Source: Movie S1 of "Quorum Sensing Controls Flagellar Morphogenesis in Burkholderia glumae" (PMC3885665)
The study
The authors examine how temperature (28°C or 37°C) and quorum sensing, the signalling by which bacteria respond to cell density, relate to flagella and individual cell movement in this rice pathogen. They compare the wild-type strain BGR1 with quorum-sensing mutants, sampling cells from different regions of the swimming ring on soft agar plates.

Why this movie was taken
It is the wild-type record at 28°C for the outer region. BGR1 was grown for 20 h on a 0.3% soft agar LB plate, and cells were taken from the O region (outer edge of the ring) and observed in LB broth. Single panel, phase-contrast microscopy with a 40× objective and a CCD camera; no fluorescent marker. The bacteria appear as dark rods on a grey background. The methods say clips ran for 30 s in total, but the frame interval is not given and it is unsure whether this file covers the full 30 s. No clock or scale bar is visible in the frames supplied.

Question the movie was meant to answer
How do individual wild-type cells from this region move, if at all, at 28°C?

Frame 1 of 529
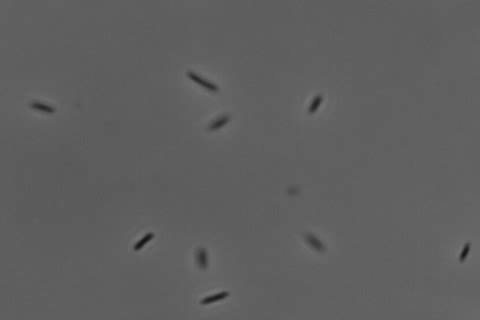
These are wild-type Burkholderia glumae cells, rod-shaped rice pathogens that can swim by rotating flagella: long helical filaments, each turned at its base by an ion-driven motor in the cell envelope. From other work, this species carries its flagella at the cell pole, and their genes are switched on through quorum sensing: TofI makes the signal C8-HSL, TofR binds it, and the regulator QsmR then activates the flagellar master genes flhDC. Cells at the outer edge of a swimming ring should descend from those that advanced furthest through the agar, but reaching the edge does not prove that each cell is swimming at sampling. The movie tests this directly, in liquid at 28°C.

About nine rods lie well apart, with no clumps or chains, so each cell's movement can be judged without neighbours pushing it. They point in many directions, with no shared alignment. Some are sharp and others blurred, placing them at different depths in the broth, so at least some are probably suspended rather than stuck to the glass. The longest rods may be nearing division, though no constriction is clear. Flagella are too thin to resolve by phase contrast, and one frame cannot separate swimming from Brownian drift; sustained directed travel would be the evidence for working motors.

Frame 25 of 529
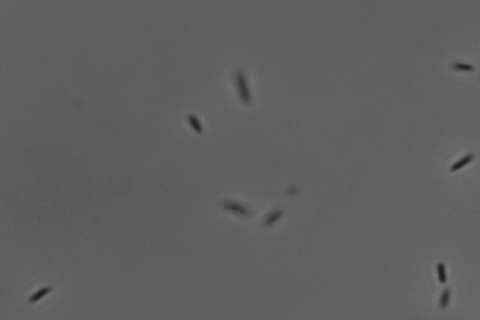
The cells are swimming under their own power, and every rod that stays in view covers several body lengths. Flow cannot explain this, because neighbours travel in opposite directions along their own long axes while two faint specks stay fixed. Brownian drift would not give such sustained tracks. Motor-driven flagella are therefore the likely source of thrust, though the filaments remain unseen.

Paths differ between cells. Three rods hold nearly straight runs, while the uppermost right-hand rod curves through a broad arc. The longest rod advances, slows around frames 13 to 17, then heads back with its body still pointing much the same way before veering off. Backing up without turning around suggests its motor switched rotation, turning pushing into pulling, as known from other polarly flagellated bacteria (PMC5711944). One lower-left rod first turns and tips in place until about frame 9, then swims roughly three body lengths and stops near the field's centre from about frame 21, so a swimmer can park. Several rods sharpen or blur as they travel, so they are also changing depth, which supports the earlier view that they are suspended.

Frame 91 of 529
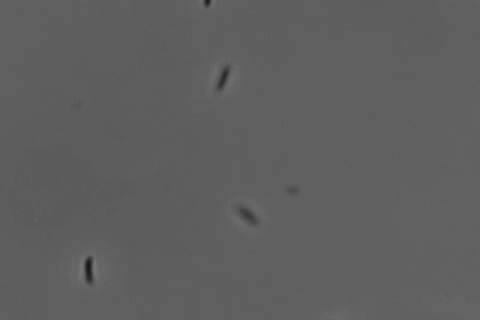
Most cells keep swimming fast enough to cross or leave the field, so the drop from nine rods to four reflects traffic out of view or focus rather than cells dying or stopping. From about frame 69 to 91, two rods appear to run nearly straight along their long axes, covering roughly four to five body lengths every 11 frames, as expected from steady flagellar thrust.

The central rod that parked earlier behaves differently. It rocks in place until about frame 84, so even a cell that can swim does not travel at every moment. It then swings roughly 90° within about four frames, and its midpoint moves to the other side of a fixed point about a quarter of its length from the middle. Pivoting about one off-centre point is what a tether to the glass would give, perhaps through a flagellum or near a pole. The swing is faster than any seen in a motionless mutant from the same study, if filmed at a similar rate, so its motor may still be turning. At frame 36 a compact bright-centred spot is probably a cell seen end-on: a rod lies there again by frame 38.

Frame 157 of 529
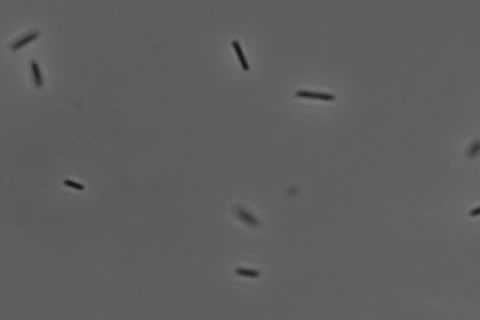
The cells are still swimming, and the field refills from four rods to nine, two of them cut by the edge. This supports the view that the earlier drop was cells moving in and out of view. The longest rod enters around frame 113 and runs almost straight to frame 157, covering nearly two body lengths every 11 frames, so flagellar thrust can drive even this possibly predivisional cell. Reversals recur. One rod swims out near frame 98, backs in along the same axis by 104, then follows a smooth arc, its body turning with its path. A short rod runs past the central one and from about frame 151 backs up, its body swinging by only about 25°. Another slows between 113 and 119, reorients and leaves in a new direction, probably after a motor switch.

The central rod swings about 70° one way and back without leaving, its midpoint still circling the same off-centre point. It is probably still tethered to a surface. A swing this slow could come from Brownian motion or from its motor.

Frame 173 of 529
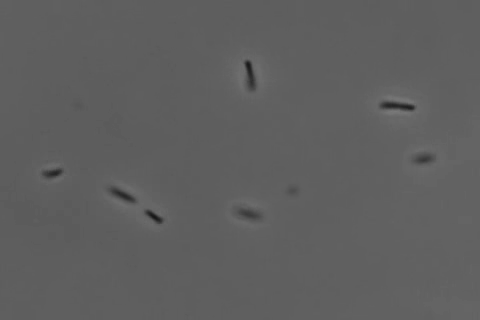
The cells are alternating runs with stops and reversals, so flagellar thrust is changing within single cells. The longest rod runs forward, slows near frames 168 to 170, then backs up by 173 with its body axis nearly unchanged. This second clear backing event strengthens the case for a switch in motor rotation. The lower rod curves, then almost halts after frame 168, either pausing or about to reverse. Another rod follows a smooth arc, its body turning with its path.

The short rod on the left barely moves until that cell passes, then pivots and swims off. Fluid disturbed by the passing cell might have contributed, but a motor change could simply coincide.

The upper rod creeps forward while its slight bend appears to flip sides. It is probably a curved body rolling against its flagellum's rotation, which must balance torque. The blurred rod on the right wobbles strongly as it advances. The central rod only rocks in place, still consistent with tethering.

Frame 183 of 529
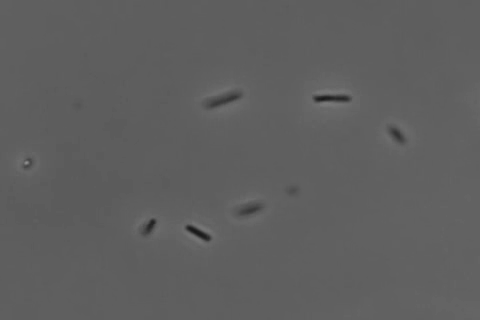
Swimming cells now steer in several ways. One mid-sized rod drives almost straight past a shorter, nearly stationary neighbour, keeping its heading through the encounter and slowing only after about frame 180. The short rod swings widely as its neighbour arrives and keeps pivoting afterwards without travelling. Both are sharp, so they lie at similar depth; contact or disturbed fluid could have turned it, but its own motor remains possible.

The upper rod turns nearly a quarter circle within about one body length, and the blurred right-hand rod curves in the same sense. In other bacteria, drag on a counter-rotating body near glass bends paths this way, though two cells cannot establish that here. The long right-hand rod keeps a steady run.

The left-hand rod stops advancing and tips repeatedly, shrinking to a bright-centred spot at 180, showing as a short rod at 181, then a spot again at 183. This strengthens the end-on reading of frame 36's spot. The central rod still only rocks in place.

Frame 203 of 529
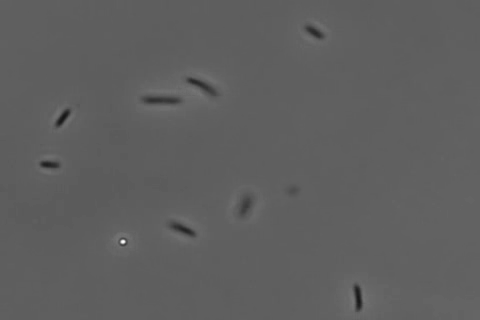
Two rods reverse direction, adding to the evidence that each cell can switch flagellar thrust. The mid-sized rod swims on until about frame 190, then from 193 retraces its way along its long axis without turning around. The upper rod does the same, backing off between 193 and 200 as the longest rod approaches. Sensing its neighbour is not needed to explain this, since reversals also occur away from other cells. The two then pass, apparently overlapping at 200; their difference in focus suggests separate depths. The longest rod hardly deviates and covers over four body lengths in 20 frames.

The short rod makes little headway as it reorients, then stands end-on by 203 as a bright-centred spot, strongly supporting that reading of the earlier spots. The left rod does the converse: it tips, blurs, refocuses by 200 and swims off.

The central rod swings roughly 45° between 193 and 196 without leaving its place, then largely holds that angle. This fits a tether that permits pivoting, though what turned it remains unclear.

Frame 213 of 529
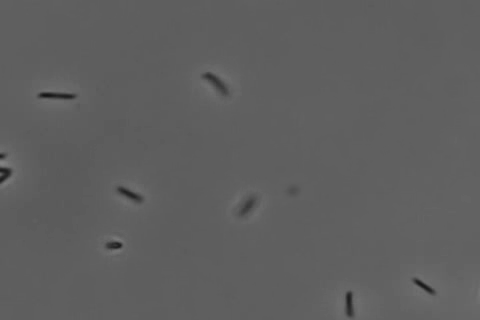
Two distant cells reverse almost together between about frames 206 and 208, so reversal looks like routine behaviour. The lower right rod swims toward the field's centre, then retraces its path without turning around. The lower of the two left rods does the same just as its neighbour closes in, and the pair leave overlapping at the edge. That neighbour could have prompted it, but the right-hand cell reversed with nothing nearby, so independent motor switching is simpler.

The mid-sized rod, backing since 193, slows sharply after 210, perhaps before another switch. The longest rod never wavers, covering about two and a half body lengths and coming into focus, while a new rod swims in along its own axis.

The end-on cell tips, partly rights itself at 208, then lies flatter, with little net travel; a pole held at glass could explain this, though that is a guess. The curved rod's bend flips sides again with little advance, supporting body rolling. The central rod still only rocks.

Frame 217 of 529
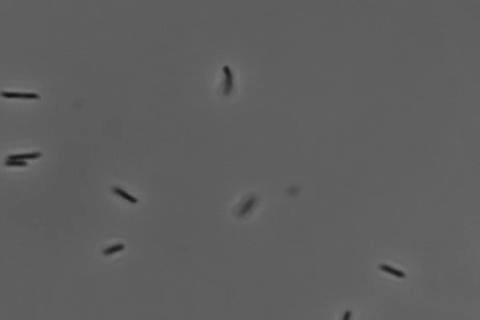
Motile and nearly stationary cells again share the same field, so the wild-type cells differ in thrust from moment to moment. The longest rod keeps its heading for about one more body length, and the rod entering from the lower right also swims steadily. Their shared larger step between 214 and 215 probably reflects uneven frame timing, not a burst of motor activity.

At the left edge, a longer rod enters while both departing cells are still partly in view, so it is a third cell. Beside it a shorter rod comes back, probably one of the pair turning at the edge. The shorter one swings from oblique to nearly parallel with its longer neighbour. Flow around the bodies or contact could align them; these frames cannot tell which.

The mid-sized rod hardly advances but rocks toward horizontal and back, so no further reversal has followed its slowing. The curved rod pivots about 45° around its blurred lower end, perhaps because that pole is held. The formerly end-on cell flattens further without travelling, and the central rod stays put, as a tether would predict.

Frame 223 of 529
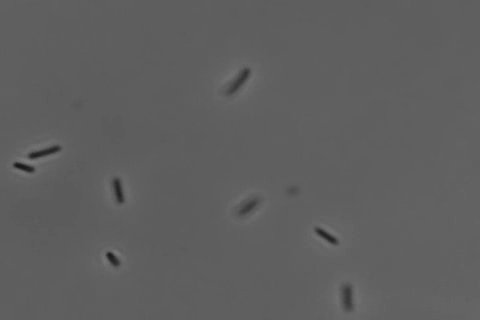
The cells now divide into steady swimmers and cells that mainly turn in place. The longest rod leaves along its old heading, while the right-hand rod travels nearly three body lengths, its path bending slightly. Both take a large step from 217 to 218, then smaller ones, supporting uneven frame timing over motor bursts. The lower rod that had backed almost out of view turns back around frame 218 and advances again, rocking and blurring, without ever fully leaving; this is its second reversal.

The left-hand pair is not stuck together: the longer cell slides past its neighbour, then stalls after about 220 as their axes diverge.

The short, formerly end-on rod turns steadily through roughly 110° without travelling, foreshortening near 221 as it tips in depth. Such one-way turning fits a motor working against a held flagellum or pole, although tipping exaggerates the apparent turn, so Brownian rotation is not excluded. The mid-sized rod pivots about 45° in the opposite sense, so a shared current is unlikely. The curved rod swings again about its nearly fixed lower end, strengthening the held-pole idea, and looks straighter by 223, as body rolling predicts. The central rod swings modestly but stays put.

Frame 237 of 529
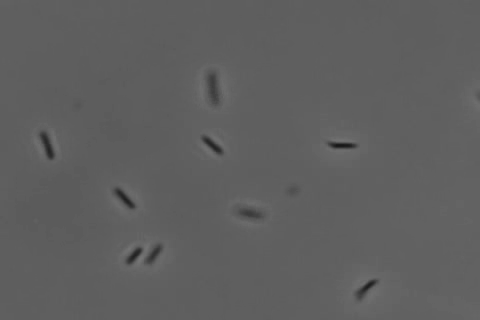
Steady swimming and turning in place continue side by side. The right-hand rod covers over five body lengths along an almost straight path, and a newcomer from the right covers about four while its body turns gently with its path, as expected from sustained flagellar thrust. The lower rod backs almost out of view by 230, then a rod re-enters there and advances, probably the same cell reversing twice.

The longer left-hand rod stays in place while its partner leaves, then swings through roughly 90° after 228, so continued contact is not needed to turn it. The short rod turns one way by about 100° and shifts by roughly a body length. A rod swimming up from below then draws alongside and comes to lie nearly parallel, possibly through fluid coupling or contact.

The central rod swings about 70° as the swimmer passes, but its blur suggests a different depth, and it has swung similarly when alone. Both ends of the curved rod shift, weakening my earlier held-pole idea.

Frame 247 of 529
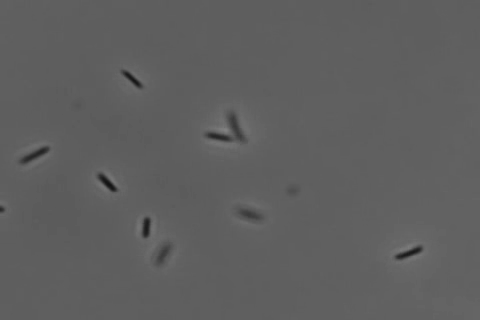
The cells are switching between turning in place and running, so a nearly stationary cell can still have working motors. The mid-sized rod barely moves until about frame 242, then sets off along its long axis and covers about a body length by 247. The lower pair separates: the sharper cell swims away while its blurred neighbour swings back and forth with little travel. Both first rotate in the same sense between 239 and 240, which suggests fluid coupling, but they are not stuck together.

Two swimmers hold nearly straight runs of about four body lengths each. One meets the curved rod, and they overlap by 247; the difference in focus suggests separate depths, and the swimmer keeps most of its heading. The curved rod itself advances over a body length while swinging and flexing in outline, so a permanently held pole is now unlikely.

The left-hand rod turns about 100° with little travel, in the same sense as before, making nearly 190° in 19 frames. Motionless mutant cells in the same study never turned more than about 105° in that many frames, so its motor is probably driving the turn if the clips run at similar rates. The central rod only rocks, still consistent with tethering.

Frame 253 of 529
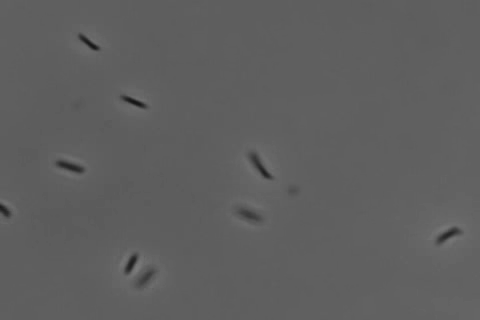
Flagellar thrust still carries most cells along their axes. Two upper rods cover about two and three body lengths, and the longer left-hand rod slides out of the field. The mid-left rod follows a curve, its body turning about 30° with its path. The swimmer that overlapped the curved rod moves clear with its heading bent only slightly; the curved rod then advances about a body length, confirming that it is not held. Simultaneous doubled steps in several swimmers again point to uneven frame timing.

The right-hand rod rocks as it advances and looks bent by 253, as expected if its body rolls against its flagellum.

In the lower pair, the short rod rocks in place until 249, then swings and swims off. Its blurred neighbour, which earlier swung back and forth, now appears to turn one way through roughly 190°. Such sustained rotation favours motor drive over Brownian motion, though flow from the passing cell may contribute late on. The central rod only rocks.

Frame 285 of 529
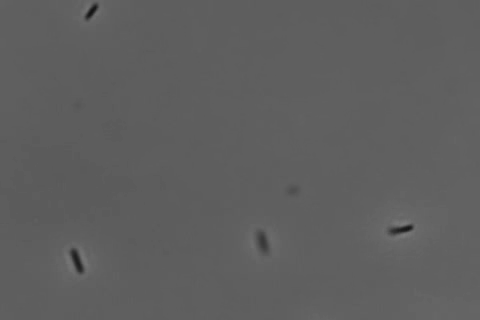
The cells keep switching between running and turning, and now the long-stationary central rod travels too. It holds its place through frame 283, then by 285 has swung steeper and shifted about one body length along its new axis while the fixed speck beside it stays put. A broken tether would allow this, as would a motor resuming; my lasting-tether reading no longer holds, though so short a move cannot yet prove sustained swimming.

The mid-left rod gives the clearest sequence. It advances to frame 258, stalls until about 269 while its body turns, about 130° in one direction by 274, then swims roughly three body lengths along its new axis. This stop and turn works as steering, probably through a change in motor rotation. The right-hand rod reverses at about frame 257, backing off along its axis for about a body length without turning around, then swings through large angles from about 264 without matching progress.

The curved rod straightens by 258 and runs about five body lengths out of view, so its earlier stall was temporary. Both lower cells also leave by 269, so turning in place did not mean being stuck.

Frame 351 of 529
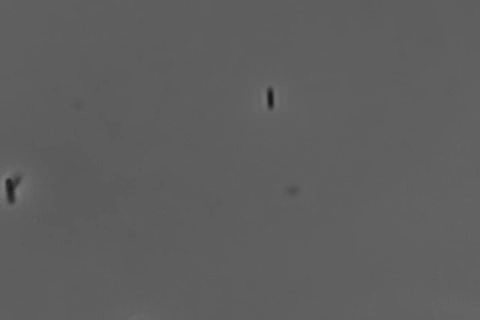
The central rod has swum away. After frame 285 it runs about three more body lengths along its axis and crosses the edge of the field by 293, coming into sharper focus as it goes, while the fixed speck beside its old site remains. A broken tether with a working motor explains this best, though the movie does not show what released it.

Elsewhere, steady swimming persists. From frame 318, a long rod covers three to four body lengths every 11 frames along its axis and keeps most of its heading past a blurred cell, probably at another depth. That cell had swum in fast; it stops near frame 325 as the long rod passes, creeps backward, then swims off from about 347. Disturbed fluid could have contributed, but motor switching could simply coincide. The upper-left rod runs about three lengths per 11 frames until 307.

The right-hand rod swings and foreshortens until about 318, then swims out. A rod at the left edge rocks until about 324, then turns one way by roughly 70° by 338 and holds; motionless mutant cells can turn this far, so no motor is needed. A fainter rod then overlaps it; the forked outline suggests two cells, not branching. Numbers rise to about eight and fall to three, again consistent with traffic.

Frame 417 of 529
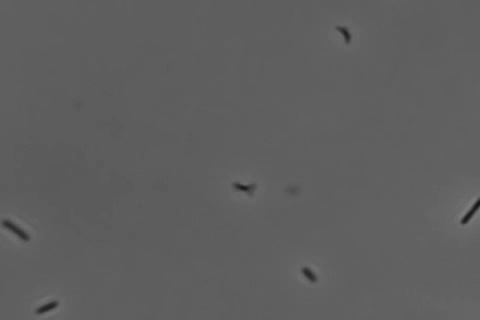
The cells keep mixing runs with turning in place, and incoming swimmers raise the count from about three or four to six. A short rod swims along its long axis, covering a little over two body lengths every 11 frames, until frame 409. It then backs up about two body lengths without turning around, another sign that its motor switched. By 417 it has stopped and its image looks forked; the body swings widely from frame to frame, so a fast swing or tilt smearing the image is likelier than branching. A longer rod crosses to the right-hand edge, covering about two body lengths every 11 frames, then under one as its body swings.

The left-hand rod stays within a few body lengths of the edge but changes its turning sense. It turns about 105° one way by frame 378, nearly 190° the other way by 404, then about 145° back by 416. The last two swings outpace motionless mutant cells from the same study, so a motor that switches rotation is the likely drive. It is a single unbranched rod by 362, supporting the two-cell reading of the earlier fork. Its outline bends at 384, then looks straighter by 406, as a curved body rolling would.

An upper cell also looks bent; wobbling or tipping could explain its shape.

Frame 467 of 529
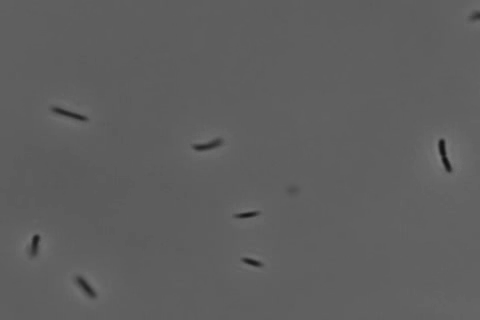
The cells keep both states going, and a probably dividing cell now swims too. A blurred long rod enters from the lower right, swims along its axis and sharpens, showing a midcell gap by frame 442. It slows after 450, then swings widely with little travel. By 467 a clear constriction separates its two halves, which meet at an angle. This is probably a late-dividing cell, hinging where the daughters join, so division need not stop the motors; two cells joined end to end is the alternative.

The longest swimmer enters just after 430 and covers about two body lengths every eight frames along a broad arc, its body turning with its path. Two rods that enter at the left edge near 442 and 448 cross the other way, again excluding bulk flow.

The left-hand rod turns one way through nearly a full circle, about 350° by frame 450, while creeping inward by roughly a body length. Motionless mutant cells in the same study never turned more than about 135° over as many frames, so its motor is probably driving it. The forked cell becomes a plain rod, turns about 60° and swims off from about 420, so its fork was a passing wobble or tilt, not a branched body.

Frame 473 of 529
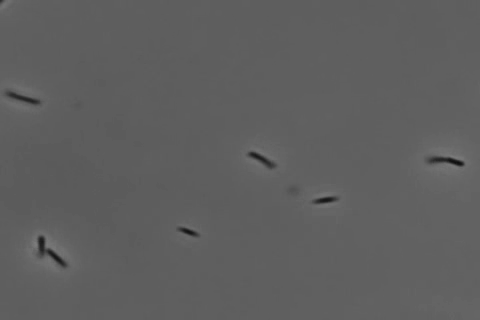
Several cells are running while two turn in place. The two short central rods separate in opposite directions along their own axes, each covering about three body lengths, so flagellar thrust rather than flow carries them. Simultaneous larger steps at frames 468 and 471 again point to uneven frame timing.

The central curved rod advances nearly two body lengths as its bend flips repeatedly, with similar shapes returning about four frames apart. This regular cycle strengthens the body-rolling reading, though sparse sampling could hide the true roll rate.

The probably dividing cell stays in place but swings roughly 70°, mostly between 470 and 471. Its halves look almost straight at 469 to 470, then angled again; a rigid kink seen while rolling would also do this, so hinging is not established.

A swimmer slows as it reaches the left-hand rod, which briefly becomes a distorted, bright-centred shape, probably tipping in depth, then reappears as a rod. By 473 the two form a V, showing how separate cells can look forked.

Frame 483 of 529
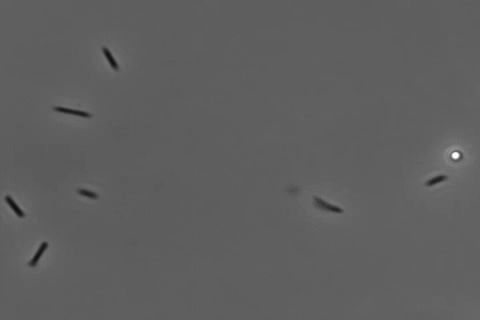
Flagellar thrust is being regulated separately in neighbouring cells. The two short rods keep swimming apart, each covering four to five body lengths, while the long upper-left rod reverses. It had been running toward the edge until frame 473; it then creeps back along the same axis, wobbling, without turning around, and from 481 gathers speed, covering most of a body length by 483. Other swimmers also step further then, but far less disproportionately, so its thrust probably rose. A switch in motor rotation explains the reversal.

The probably dividing cell hardly travels but tips up: its visible length shrinks at 480, and by 483 it stands end-on as a compact bright spot, its length now along the light path. A rigidly angled pair should look more elongated, so its halves are probably nearly aligned here, which favours hinging over my fixed-kink alternative without settling it.

At the left, the angled swimmer slides along its own axis across the resident rod, overlapping at 476, and clears it by 480, so the V was not a lasting attachment. The resident only pivots. The curved rod advances over two body lengths with its bend still changing, consistent with rolling.

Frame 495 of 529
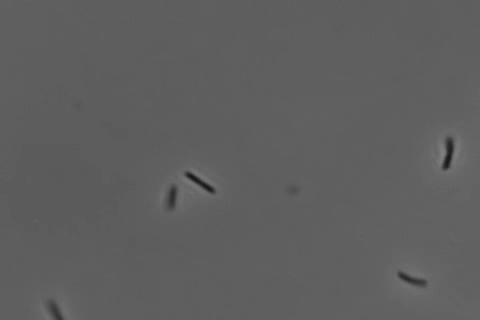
Flagellar thrust is carrying cells out of the field, and a turning cell again breaks into a run. The lower left-hand rod, probably the long-lingering one, hardly moves until frame 487. It then foreshortens as it tips in depth, turns by about 60° and swims roughly two body lengths out along its new axis, so it was not lastingly held.

The long upper rod covers nearly four body lengths on a gently bending path, so its reversal has become a sustained run. A shorter, faster swimmer crosses behind it between 491 and 495 and turns by about 45°. Contact or disturbed fluid could have deflected it, or its own motor could have switched.

The probably dividing cell tips back from end-on by 487, then rocks almost in place, its bend changing. At 485 one end still shows a bright ring; its halves may differ in tilt, but a straight tilted rod could look similar. The curved rod alternates shallow and steep angles while advancing over three body lengths, compatible with the earlier four-frame rolling cycle.

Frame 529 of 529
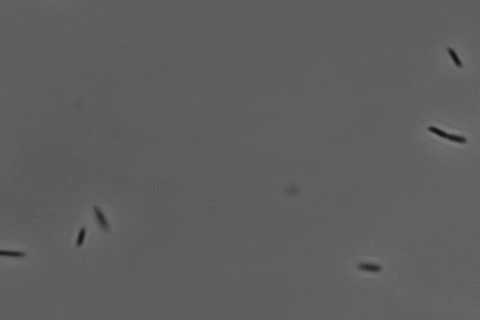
Flagellar thrust keeps cells moving to the end of the movie, and arrivals refill the field. The long rod runs nearly straight for about five body lengths until frame 512, while the short swimmer and the curved rod leave, so numbers dip to two clear cells at 506, then reach six or seven. One newcomer, probably the same short rod from 512 to 529, follows a broad arc at roughly three body lengths per interval, its body turning with its path. A lower-left cell apparently slows, swings and heads out.

The probably dividing cell stays within about half a body length while its angle changes widely. Its halves look almost straight at 501 and 518 but angled at 529, with a clear midcell gap; they do not separate, and hinging versus a rolling kink remains unsettled.

Most wild-type cells from the outer ring therefore swim individually at 28°C, with pauses, turns and reversals. Their flagella and quorum-sensing control are not visible here.

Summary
Wild-type B. glumae cells swim individually, probably driven by flagella too thin to resolve here. Times are frame numbers because the frame interval is unknown. By frame 25, rods were travelling several body lengths along their own axes in different directions while two specks stayed fixed, which rules out flow and makes Brownian drift inadequate. Thrust varied within single cells: the longest rod backed up without turning around by 25, as did another long rod by 173, several others between 193 and 208, and more at 257, 409 and 473, as expected if motors switch rotation. Other cells turned in place and then ran; one stalled at 258–269, turned about 130° by 274 and swam off. The central rod swam in, parked from about 21, pivoted about one off-centre point as if tethered until 283, then swam out of the field by 293. Counts rose and fell as cells crossed the field or changed depth. From 442 a probably dividing cell showed a midcell gap; it slowed after 450 and had not separated by 529.

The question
Wild-type cells from the outer region mostly swim at 28°C, as separate rods making straight or curved runs broken by pauses, turns and reversals. The movie answers this clearly in qualitative terms. Frames 1–25 show directed travel in several directions, 168–173, 193–208 and 473–483 show reversals, 258–285 show a stop, turn and new run, and 467–483 show neighbours swimming apart. Cells were travelling at roughly half to two-thirds of the tracked moments, whereas in the study's clip of the mutant BGS9 at 37°C the cells only rocked and tipped in place. Pauses did not mark separate immotile cells: the central rod swam before and after its long stop. Absolute speed remains unmeasured without a scale or a known interval. Flagella and quorum-sensing control are not visible here.

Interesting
Reversing and turning in place may be two outcomes of motor switching, one retracing a path and the other choosing a new heading. Some in-place turns are probably motor-driven: one cell turned nearly 190° in 19 frames and another about 350° in 33, whereas the motionless mutant never exceeded about 105° in 20 or 135° in 34, assuming similar frame rates. I am less sure whether such cells are briefly held at glass. Fluorescently labelled flagella, filmed fast both near and far from the surface, would test this.

A probably dividing cell swims in, then slows and swings with its constriction visible (442–529). Division may not stop the motors, but two poles might carry competing flagella. I am fairly sure of the constriction, but not that it caused the slowing; two cells joined end to end remain possible. Membrane and flagellar stains with tracking through separation would tell.

The curved rod's bend changes side about every two frames, a cycle of about four frames near 464–475, probably as its body rolls against flagellar torque. Confidence is moderate, because sparse and uneven sampling could hide the true rate. High-speed imaging, comparing roll rate with swimming speed, would test it.

